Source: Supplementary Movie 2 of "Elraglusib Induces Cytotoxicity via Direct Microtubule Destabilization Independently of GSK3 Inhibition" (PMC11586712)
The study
Elraglusib (9-ING-41) was developed as an inhibitor of the kinase GSK3. The authors treat cultured human cells with it, with other GSK3 inhibitors or with known drugs, and ask how it acts on them, including on cell division.

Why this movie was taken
It is the vehicle control (0.1% DMSO, no drug) for a companion movie of cells in 1 µmol/L elraglusib. The file's own caption gives no treatment; this comes from the paper's text. The cells are human U2OS cells expressing H2B-GFP (chromatin) and mCherry-α-tubulin (microtubules). One greyscale channel is shown; it is presumably H2B-GFP, though the frames do not say so. Single panel, widefield, 20× air objective, 37°C. Medium was changed to the test medium immediately before imaging. One frame every 5 min for about 24 h (283 frames); no printed clock. Scale bar 100 µm.

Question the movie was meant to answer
How do cells without the drug go through mitosis, how long does it take, how are the chromosomes arranged, and how does each division end?

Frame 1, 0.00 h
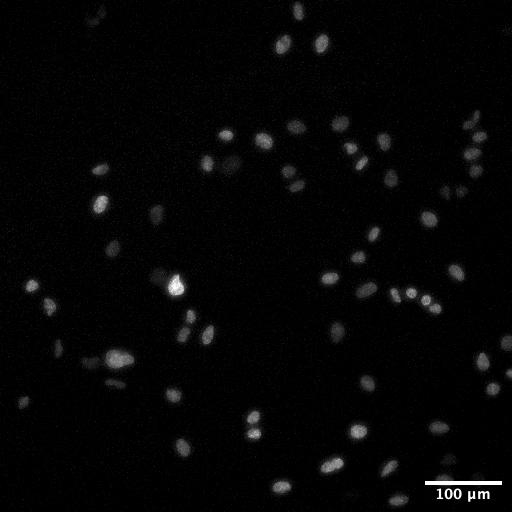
These are human U2OS osteosarcoma cells, and the signal, presumably H2B-GFP, reports their chromatin; cytoplasm and spindle go unseen. H2B sits in nucleosomes, so the label follows DNA from the diffuse interphase nucleus into condensed chromosomes and back. In a normal division, known from other work, chromosomes condense, kinetochores capture spindle microtubules and the chromosomes congress to a metaphase plate. The spindle checkpoint restrains APC/C until every kinetochore is attached; then cohesin is cleaved, sisters separate, and two nuclei re-form, usually within about an hour of entry. These vehicle-treated cells should set the baseline for timing, alignment and outcome against which the drug can be judged.

At the start the population is almost entirely in interphase: most nuclei are smooth ovals roughly 15–25 µm long with mildly textured chromatin, and I see no unambiguous metaphase plate or anaphase pair. Several small, closely paired nuclei are probably sisters from recent divisions, which would fit an unsynchronised, cycling culture, though neighbours can also lie close by chance. Brightness differs widely between nuclei, probably mostly through reporter expression. One very bright, angular nucleus and one large, lobed one show that some cells are atypical before any comparison begins, as expected in this aneuploid line.

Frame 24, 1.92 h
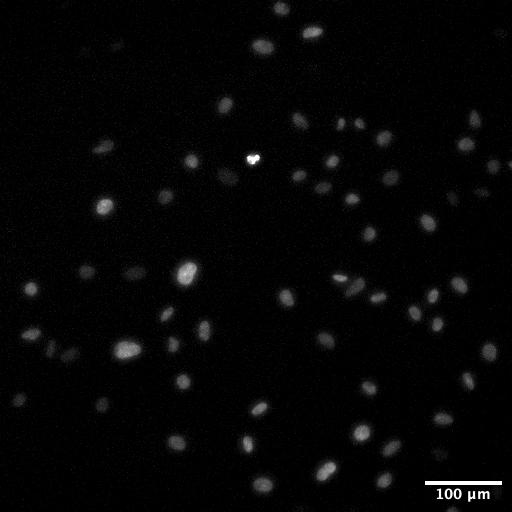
Cells are now entering mitosis, and one has gone through it. In the upper right of the colony, a nucleus still looks like one interphase oval at 1.00 h and only slightly uneven at 1.25 h. Its chromosomes are clumped at 1.33 h, and by 1.58 h they are two compact, intense masses about 14 µm apart, an anaphase pair. By 1.92 h these are two small, dimmer nuclei farther apart, so the chromatin is decondensing in what are probably G1 daughters. Condensation to segregation therefore took only about 15–20 min, as expected if the checkpoint is satisfied promptly.

A second cell left interphase after 1.58 h. Its chromatin is now a dense, three-lobed cluster: probably prometaphase, though a multipolar arrangement or pyknosis is possible, and its outcome will decide.

The four small nuclei in a row have enlarged and dispersed, supporting recent sister pairs. The brightest angular nucleus has relaxed into a large, dimmer oval with no partner. Its area grows by about a quarter while its total signal holds steady, and the median nucleus grows about as much over the first hour, so cells flattening again after the medium change probably explain this better than a mitosis exited undivided.

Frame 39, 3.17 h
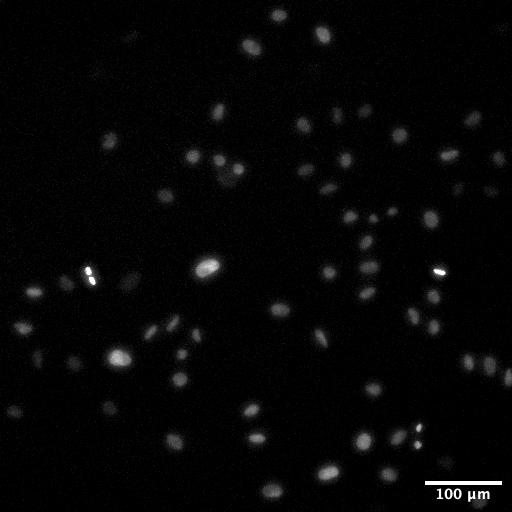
Several cells now pass through mitosis in rapid succession, each aligning and separating its chromosomes in two directions. The three-lobed cluster was indeed prometaphase: its chromatin formed two parallel plates by 2.17 h, ruling out pyknosis and a multipolar split, and two rounded, dimming nuclei by 2.75 h. A cell near the two largest nuclei was only coarsely textured at 2.33 h, congressed by 2.50 h, had segregated by 2.75 h and was decondensing by 3.00 h. Two cells on the colony's right side also produced separated daughter masses. Another there went from interphase at 2.75 h to a tight metaphase plate now. Such brisk alignment and segregation suggest prompt kinetochore attachment and checkpoint release.

One strongly labelled cell exits more slowly. Its chromatin condensed by 2.33 h and split by 2.75 h, yet the two masses remain compact and only about 14 µm apart, with their axis rotated. Telophase is probably just slow, though a chromatin bridge or failed cytokinesis cannot be excluded.

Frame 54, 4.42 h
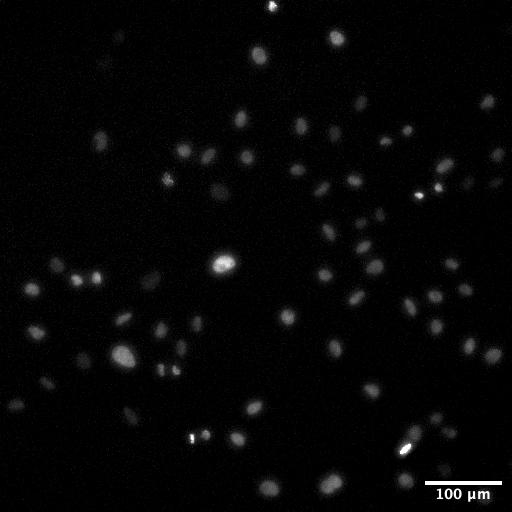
The strongly labelled cell flagged earlier does complete its division: its chromatin masses part and dim after 3.58 h, leaving two rounded nuclei about 27 µm apart with no visible bridge. That argues against lasting failure, although cytokinesis itself is unseen.

Other cells repeat a fast, ordered mitosis. The pre-existing metaphase plate split by 3.33 h. A cell in the upper right was smooth at 3.33 h, clumped at 3.58 h, aligned at 3.83 h and in anaphase at 4.00 h. Another, near the very large lobed nucleus, went from coarse texture at 3.83 h to a plate at 4.00 h, anaphase at 4.17 h and decondensing sisters now. Two more have segregated; in one, the sisters' unequal brightness probably reflects tilt or focus.

Each plate splits within about 10–25 min, suggesting the checkpoint is silenced soon after alignment, with no sign of arrest. Three further cells have now condensed, one already forming a plate, while the two largest nuclei stay in interphase.

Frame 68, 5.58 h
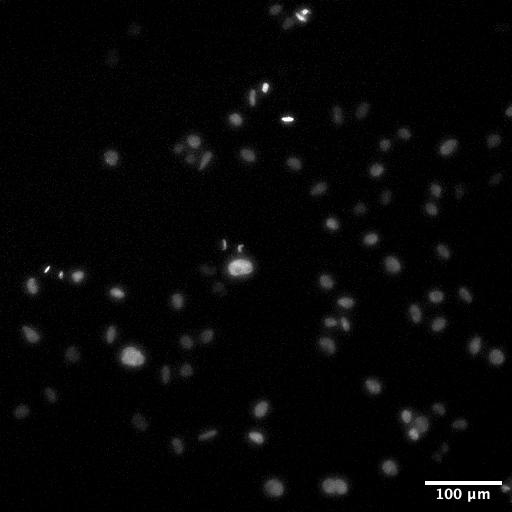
The cells keep completing mitosis quickly, and about ten separate their chromosomes in this interval, always into two masses. All three cells condensed at 4.42 h resolve: the plate at lower right splits by 4.58 h, the other two align by then and segregate by 4.83 h. A central cell shows the whole course: interphase at 4.42 h, clumped prometaphase chromatin at 4.58 h, a tight plate at 4.83 h, anaphase at 5.00 h and decondensing daughters by 5.42 h. Both weakly labelled cells flanking the large bright nucleus also divide, so faint reporter expression does not mean a quiescent cell.

One strongly labelled cell near the top split by 5.00 h, but its masses remain compact and close; slow telophase or tilt is likelier than failure, given the earlier case. Another cell has just formed a plate.

So many divisions after a start almost without mitosis may reflect recovery from the medium change, which is a guess. The two largest nuclei stay in interphase.

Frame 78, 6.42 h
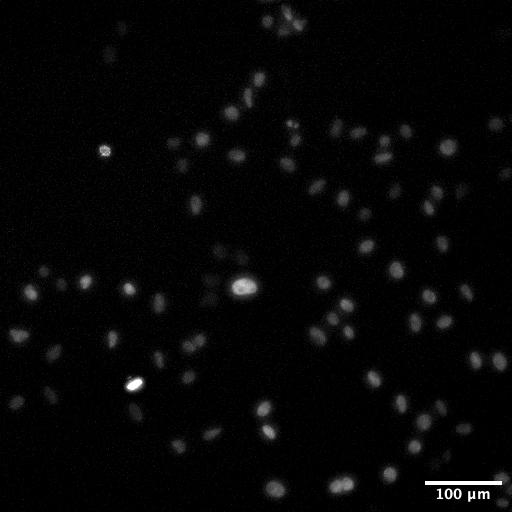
One of the exceptionally large cells has entered mitosis, so its interphase state was not permanent. Its chromatin coarsened by 5.75 h, was strongly condensed by 5.83 h and formed a thick plate by 6.17–6.25 h, with small bodies outside it. One still lies off the plate now. These are probably uncongressed chromosomes holding the checkpoint on, and a high chromosome number, guessed from nuclear size, could slow alignment. The other very large bright nucleus stays in interphase.

An isolated cell on the left went from interphase at 6.00 h to clumped chromosomes at 6.17 h; they now form a ring, probably a prometaphase rosette or plate seen along the spindle axis.

One earlier division may not have ended cleanly. The sister nuclei that separated at 2.75 h lay about 38 µm apart at 4 h but have drawn back together, and by 6.0–6.4 h they touch, about 20 µm between centres. Two neighbouring daughters could look the same, but cleavage may have regressed to leave one binucleate cell, as seen when cytoplasmic bridges fail in other human cells (PMC5355243).

The plate at 5.58 h split by 5.75 h, but one daughter's chromatin is now two small, compact bodies beside a rounder sister: a fragmented or lobed nucleus, or early death. The strongly labelled top pair has decondensed but still touches.

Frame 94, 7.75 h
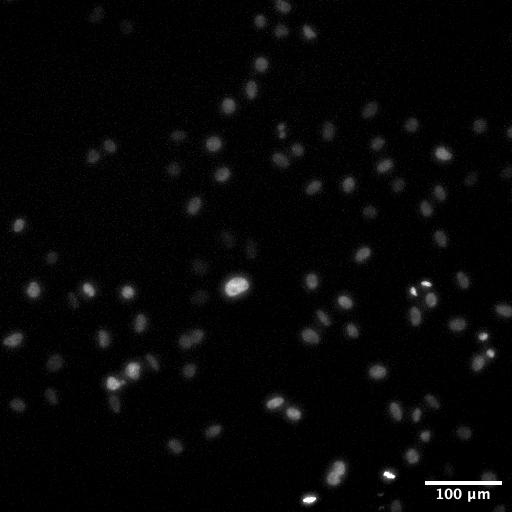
The very large cell completes a slower, less tidy mitosis. The off-plate chromosome body is no longer visible at 6.67 h, and sisters have separated by 6.83 h, about an hour after strong condensation. This order fits late congression satisfying the checkpoint. The two bright daughters are re-expanding, but one was knobbly at 7.50 h and still has a small side bulge; this may be a lobed nucleus or micronucleus from a lagging chromosome, though overlap could mimic it.

Smaller cells remain quick. The isolated cell's ring split by 6.67 h and yielded two nuclei, confirming normal mitosis. On the right, one cell went from near-interphase texture at 7.08 h to a ring at 7.33 h, a plate at 7.50 h and anaphase now; two other plates also split in two. Two cells near the lower edge have newly condensed chromosomes.

The earlier paired small bodies persist and dim without further fragmentation, favouring a lobed or divided nucleus over early death.

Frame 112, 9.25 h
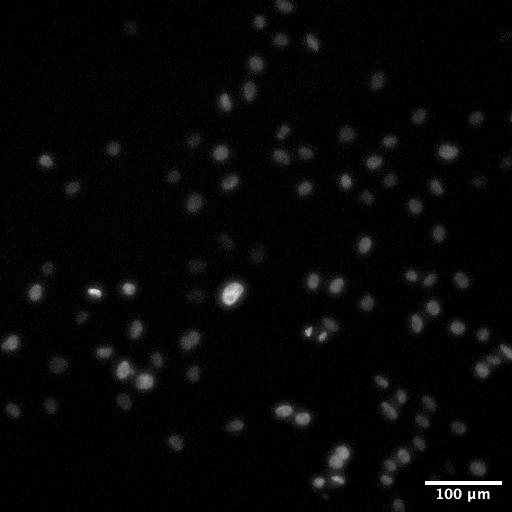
The cells keep dividing by the same fast, two-way programme, now less often: only four newly separate their chromosomes here, against about ten around 5 h, so the earlier burst may be passing.

One cell on the right gives a clean baseline. It was in interphase at 7.75 h, with clumped chromosomes at 8.00 h, a narrow plate at 8.25 h, anaphase at 8.50 h and small, dim daughters by 8.75 h. A central cell was still in interphase at 8.50 h, condensed and nearly aligned at 8.75 h, in anaphase at 9.00 h and is now in telophase. Both lower-edge cells split by 8.00 h.

A bright nucleus on the left narrows from an oval to a bar in the last 15 min. It is a daughter of the slow division near 2.7 h, so only about 6.5 h old, and no clumped chromosomes precede the bar. Its signal is about half as concentrated as in typical plates, so an interphase nucleus squeezed or seen on edge is likelier than metaphase.

The two small bodies seen since 6.42 h now look like one notched nucleus, supporting a lobed nucleus over fragmentation or death. Both daughters of the very large cell have enlarged, though one keeps its side bulge, so a micronucleus remains possible. The other giant nucleus stays in interphase.

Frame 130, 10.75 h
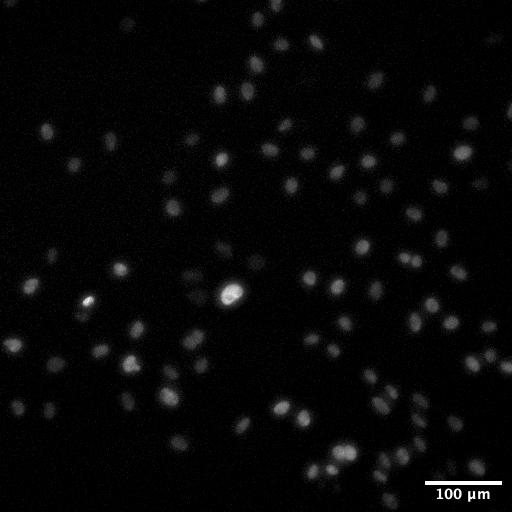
The population has entered a near-lull in mitosis: the central telophase is the only division I can follow to completion here. Its sisters decondense by about 9.75 h and now lie about 32 µm apart, as expected for normal exit into G1. If the earlier burst was a partly synchronised wave, most cells should now be in G1 or S phase, though that is inferred.

A second pair of sisters comes back together. The nuclei from the 7.58 h division on the right lay about 35 µm apart at 8.9 h but are now about 16 µm apart and touching, so that cell too may be becoming binucleate, or its daughters simply lie close.

The bright bar on the left turns but never separates over 1.5 h, far beyond the 10–25 min plates seen so far. With no clumped stage before it and its signal less concentrated than in plates, it is probably an interphase nucleus seen on edge rather than an arrested metaphase.

The very large cell's daughters have moved from about 32 to 65 µm apart, suggesting completed cytokinesis. One nucleus is now distinctly three-lobed, which supports abnormal nuclear reassembly over mere overlap, although an attached micronucleus remains possible. The other giant nucleus stays in interphase.

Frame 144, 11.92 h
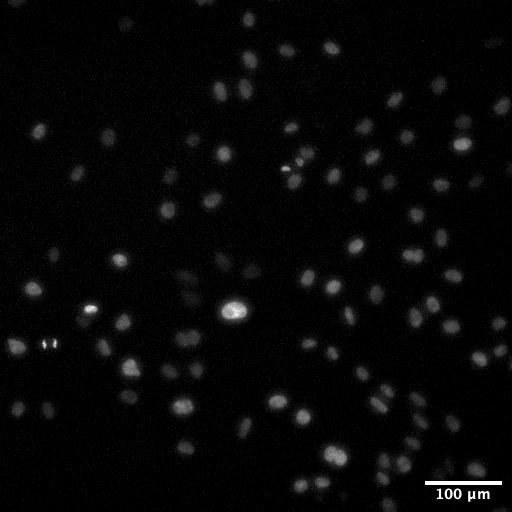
Two cells divide in this interval, so the lull continues, but the mitotic programme is as fast as before. A dim cell on the far left is still in interphase at 11.50 h, has a sharp metaphase plate by 11.75 h and is in anaphase now, with parallel sister plates about 13 µm apart. All its kinetochores must have attached within minutes for the checkpoint to release APC/C so soon. A cell in the upper centre goes from interphase at 10.92 h to clumped chromosomes at 11.17 h, a plate at 11.33–11.50 h and segregated sisters by 11.75 h. Its daughters now differ in brightness, probably through tilt or focus rather than unequal segregation.

The dense bar on the left still has not separated after about 2.7 h. Its total signal keeps creeping up, which fits an interphase nucleus adding labelled histone better than arrest or a dying, compacted nucleus. The reunited sister nuclei on the right now overlap, still without dividing. The giant nucleus stays in interphase, with dark interior patches that are probably nucleoli, and the three-lobed daughter keeps its shape.

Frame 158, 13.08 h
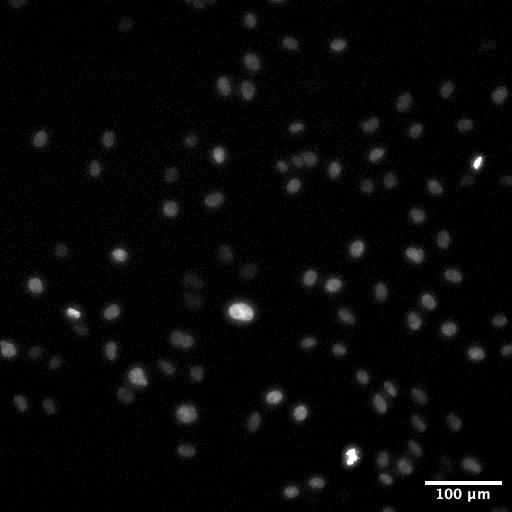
A probable binucleate cell near the lower edge has just entered mitosis. Its two touching nuclei were still separate at 12.92 h, but are now one intensely condensed, irregular chromatin mass. Such simultaneous condensation suggests one cytoplasm, with shared CDK1 activation mixing both chromosome sets after envelope breakdown, though one bilobed nucleus remains possible. Extra chromosomes, and perhaps extra centrosomes, could make alignment slow or the spindle multipolar; the outcome will tell.

A strongly labelled cell on the right goes from interphase at 12.67 h to condensed, bar-like chromatin at 12.92 h and a narrow plate now, so congression is again quick.

The far-left anaphase has become two dim nuclei about 29 µm apart, confirming exit. The upper-centre daughters have equalised in brightness, supporting tilt or focus over unequal segregation.

The unseparated bar on the left persists after almost 4 h and has shifted about 20 µm; a motile interphase cell with a narrow nucleus explains this better than arrest or death. The giant nucleus stays in interphase.

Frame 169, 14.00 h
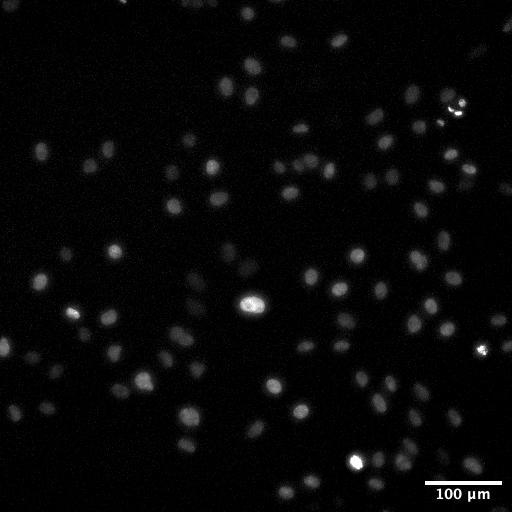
Two neighbours at the upper right divide almost together, so their chromatin overlaps. The dimmer cell is in interphase at 13.50 h, clumped at 13.58 h, at a narrow plate by 13.67–13.83 h and in anaphase at 13.92 h. The brighter one is clumped by 13.50 h, stays a compact, rounded mass, perhaps a plate seen face-on, and separates only now. The four scattered bodies are therefore two pairs of sister chromatin masses, each traceable to one parent, rather than apoptotic fragments or a multipolar anaphase. Each checkpoint releases APC/C on its own schedule.

Nearby, the strongly labelled plate splits by 13.25 h, and its sisters are now dimmer nuclei about 30 µm apart.

The probable binucleate cell aligns slowly. Its chromatin is bar-like by 13.25 h, with arms projecting until 13.67 h, and is compact from 13.83 h but still undivided about an hour after condensing. Late-congressing chromosomes could be keeping the checkpoint active.

Another right-side cell, in interphase at 13.83 h, now has clumped chromatin, probably prometaphase. The left bar remains unsplit after nearly 5 h, most likely an interphase nucleus, and the giant nucleus stays intact.

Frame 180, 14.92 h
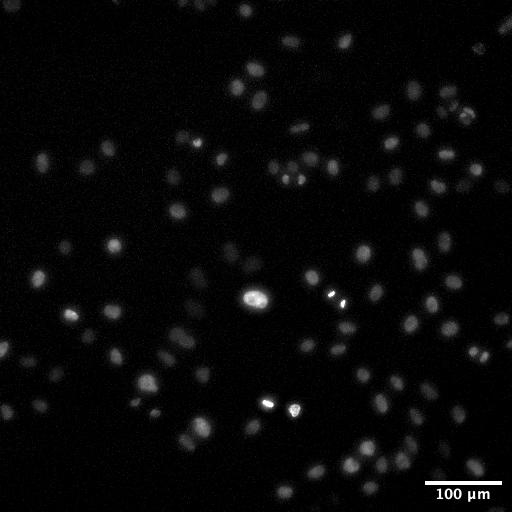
The lull has ended: six cells separate their chromosomes in this interval, all into two masses. One cell shows how quickly attachment satisfies the checkpoint. Its chromatin was condensing at the nuclear rim at 14.50 h, clumped at 14.58 h, aligned at 14.75 h and is in anaphase now. The right-side prometaphase cell aligned by 14.17 h, split by 14.33 h and has re-formed two small nuclei.

The probable binucleate cell resolves as a delayed but bipolar division. It split by 14.17 h, about an hour after condensing, into two large, decondensing nuclei. Pooled chromosome sets on one two-poled spindle would explain this.

At the upper right, the four sister masses of the two neighbouring divisions dim and expand as they decondense. The brighter pair overlaps in projection, so its two re-forming nuclei look like one lobed, ring-like cluster.

Two strongly labelled neighbours in the lower centre have condensed, one already at a plate. The left bar remains unsplit but is dimmer and broader at unchanged total signal: its narrow nucleus is probably flattening again rather than leaving mitosis.

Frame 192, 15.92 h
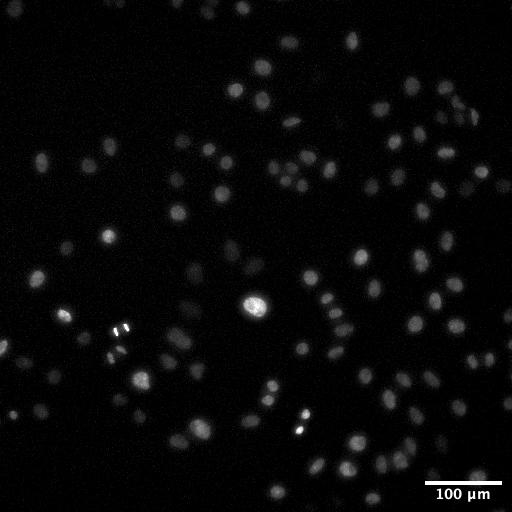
The second wave of mitoses continues, with at least five more cells separating their chromosomes into two. Two neighbours on the left show how little time the checkpoint holds them. One is in interphase at 15.25 h, at a plate by 15.42 h, in anaphase by 15.75 h and already decondensing; the other is in interphase at 15.42 h, condensed at 15.58 h, aligned at 15.75 h and in anaphase now, its sisters about 14 µm apart. Of the two strongly labelled lower-centre cells, the plate splits by 15.08 h; its neighbour stays clumped until 15.25 h and splits by 15.42 h, so congression time varies even in normal cells.

The two upper-right sister pairs have spread into four separate, decondensed nuclei, so both overlapping divisions end normally as far as chromatin shows.

The bright left nucleus remains unsplit and is now a broad oval, as an interphase nucleus would be after flattening. The giant nucleus stays in interphase.

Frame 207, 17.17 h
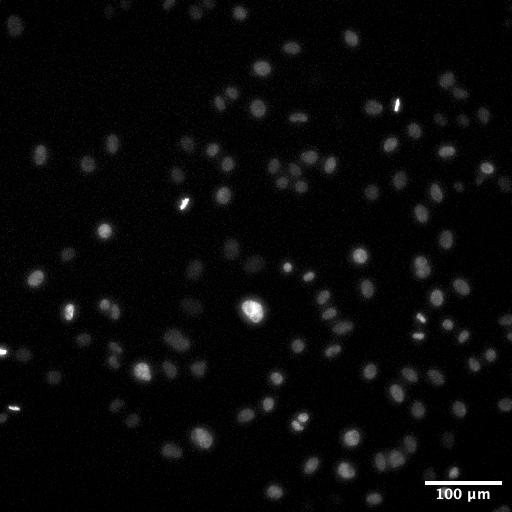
The second wave of mitoses is still running: at least five cells separate their chromosomes into two masses, and four others now have condensed chromosomes, mostly at a plate. A central cell is in interphase at 16.50 h, at a sharp plate by 16.75 h, in anaphase by 17.00 h and already has decondensing daughters about 31 µm apart. That pace needs nearly simultaneous kinetochore attachment and rapid checkpoint silencing. The upper-centre cell follows the same course, as do two neighbours on the right. In another cell, chromosome arms still project at 17.00 h but have gathered into a plate now, so congression finishes within minutes.

The four upper-right nuclei have spread out and enlarged as two dimmer and two brighter ones, as expected of G1 daughters from two differently labelled cells.

The strongly labelled lower-centre sisters have moved back to about 13 µm apart, and one looks notched. Daughters re-spreading side by side is likely, but failed cytokinesis cannot be excluded. The left bright nucleus remains unsplit, and the giant nucleus stays in interphase.

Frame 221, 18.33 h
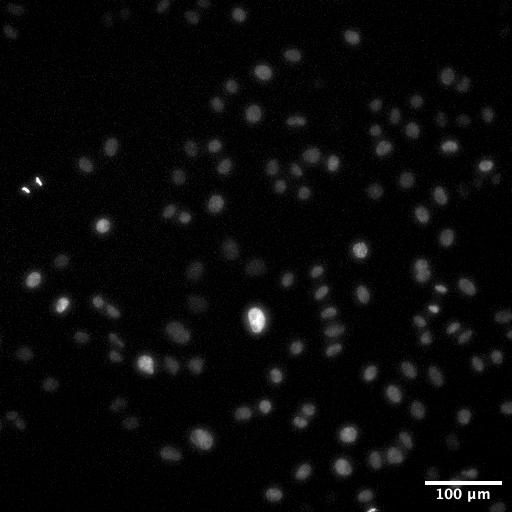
The second wave of mitoses is at full pace: at least eight cells separate their chromosomes here, each into two masses. The four plates seen at 17.17 h have all split by 17.33 h, so plates again last only minutes before the checkpoint releases APC/C. The isolated left cell is in interphase at 17.75 h, condensed at 17.83 h, aligned by 18.00 h and in anaphase by 18.17 h; its sisters are now about 20 µm apart and still compact. A right-side cell keeps much the same pace, condensed at 17.75 h, at a plate by 17.92 h and segregated by 18.17 h. In the upper right, two neighbours divide about 20 min apart and leave four small nuclei, much as the pair near 14 h did.

The lower-centre sisters have moved to about 20 µm apart and look rounder, which argues against failed cytokinesis. The left bright nucleus remains an unsplit oval, and the giant nucleus stays in interphase.

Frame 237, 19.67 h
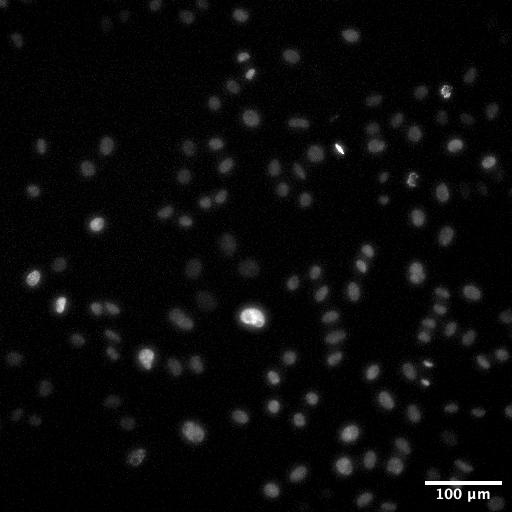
The second wave of mitoses continues: six more cells separate their chromosomes, each into two masses. Two cells, one in the upper left of the colony and one right of centre, are in interphase at 18.33 h, at a plate by 18.58 h and in anaphase by 18.75 h, so attachment and checkpoint silencing again take minutes. The upper-centre cell is clumped at 19.00 h, aligned at 19.25 h and split by 19.42 h, and its compact sisters are now decondensing.

One upper-right cell is slower. Its chromatin was clumped by 19.00 h and bar-like at 19.42 h, yet it is an undivided, ragged ring now. Either a few unattached kinetochores are holding the checkpoint on, or a plate has turned toward the viewer. Below it, another cell has entered prometaphase; a lower-left nucleus has coarsened, probably in prophase, and an upper-centre cell holds a plate.

The lower-centre sisters are now about 33 µm apart, further evidence against failed cytokinesis. The giant nucleus looks more indented but stays in interphase, and the left bright nucleus remains unsplit.

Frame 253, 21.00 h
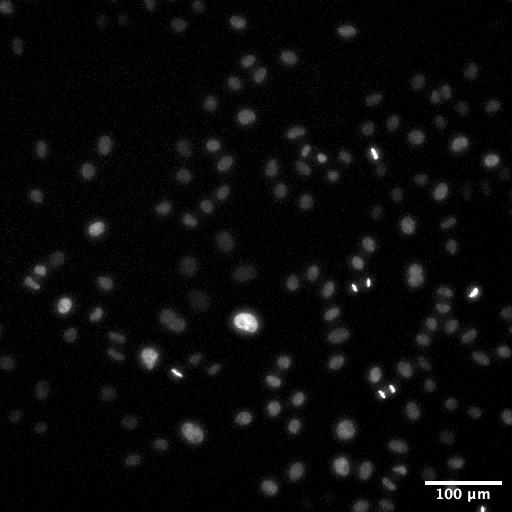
The second wave of mitoses intensifies: at least eleven cells separate their chromosomes, each into two masses, with no arrest visible among them. The ragged upper-right ring formed a plate by 19.92 h and split by 20.08 h, so its hour-long mitosis was a delay rather than a failure. The cell below it and the coarsened lower-left nucleus keep the same schedule, the latter supporting my prophase reading.

Fast cells set the baseline. A central cell is in interphase at 20.33 h, in prophase at 20.58 h, at a plate by 20.75 h and in anaphase now. A lower-right cell goes from clumped chromosomes to anaphase within 15 min, so its kinetochores must attach and silence the checkpoint promptly.

Two adjacent lower-left cells align about 45 min apart. They are sisters born at 4.17 h beside the very large cell; the first splits at 20.42 h, so its cycle took about 16 h. The return of first-wave daughters probably helps swell this wave. Four cells now have condensed chromosomes. A strongly labelled far-left cell divided by 20.33 h, while two other bright left nuclei stay unsplit, and the giant nucleus remains in interphase.

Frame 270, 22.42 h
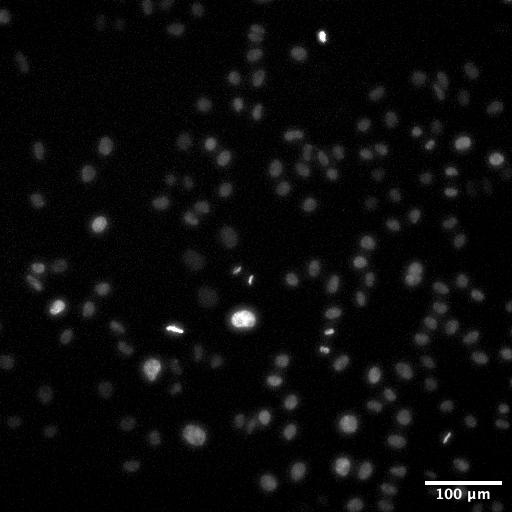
The second wave of mitoses continues at full pace: at least a dozen cells separate their chromosomes, each into two masses. The most informative is a binucleate cell left of the giant nucleus. Its two nuclei are the sisters that separated at 2.75 h, came back together by about 6 h and have stayed in contact since. They glide up to about 48 µm apart by 22.08 h, touch again and turn granular together by 22.17 h, and have now merged into one straight plate about 23 µm long, against roughly 17 µm in ordinary cells. The plate's signal is close to the sum of both nuclei. One cytoplasm with shared CDK1 activity and, probably, one bipolar spindle explains this, so the earlier division most likely failed in cytokinesis, or its daughters fused later. Unlike the earlier delayed binucleate division, alignment takes 15 min or less.

Two other cells keep the fast baseline: each is in interphase at 21.67 h, in prometaphase at 21.92 h, at a plate by 22.17 h and segregated now. One of their compact sisters looks notched, perhaps through tilt. A right-side cell held a chromosome ring for at least 10 min, then aligned by 21.92 h and split by 22.17 h.

A top cell remains condensed and a lower-right plate is unsplit. The giant nucleus and bright left nucleus stay unchanged.

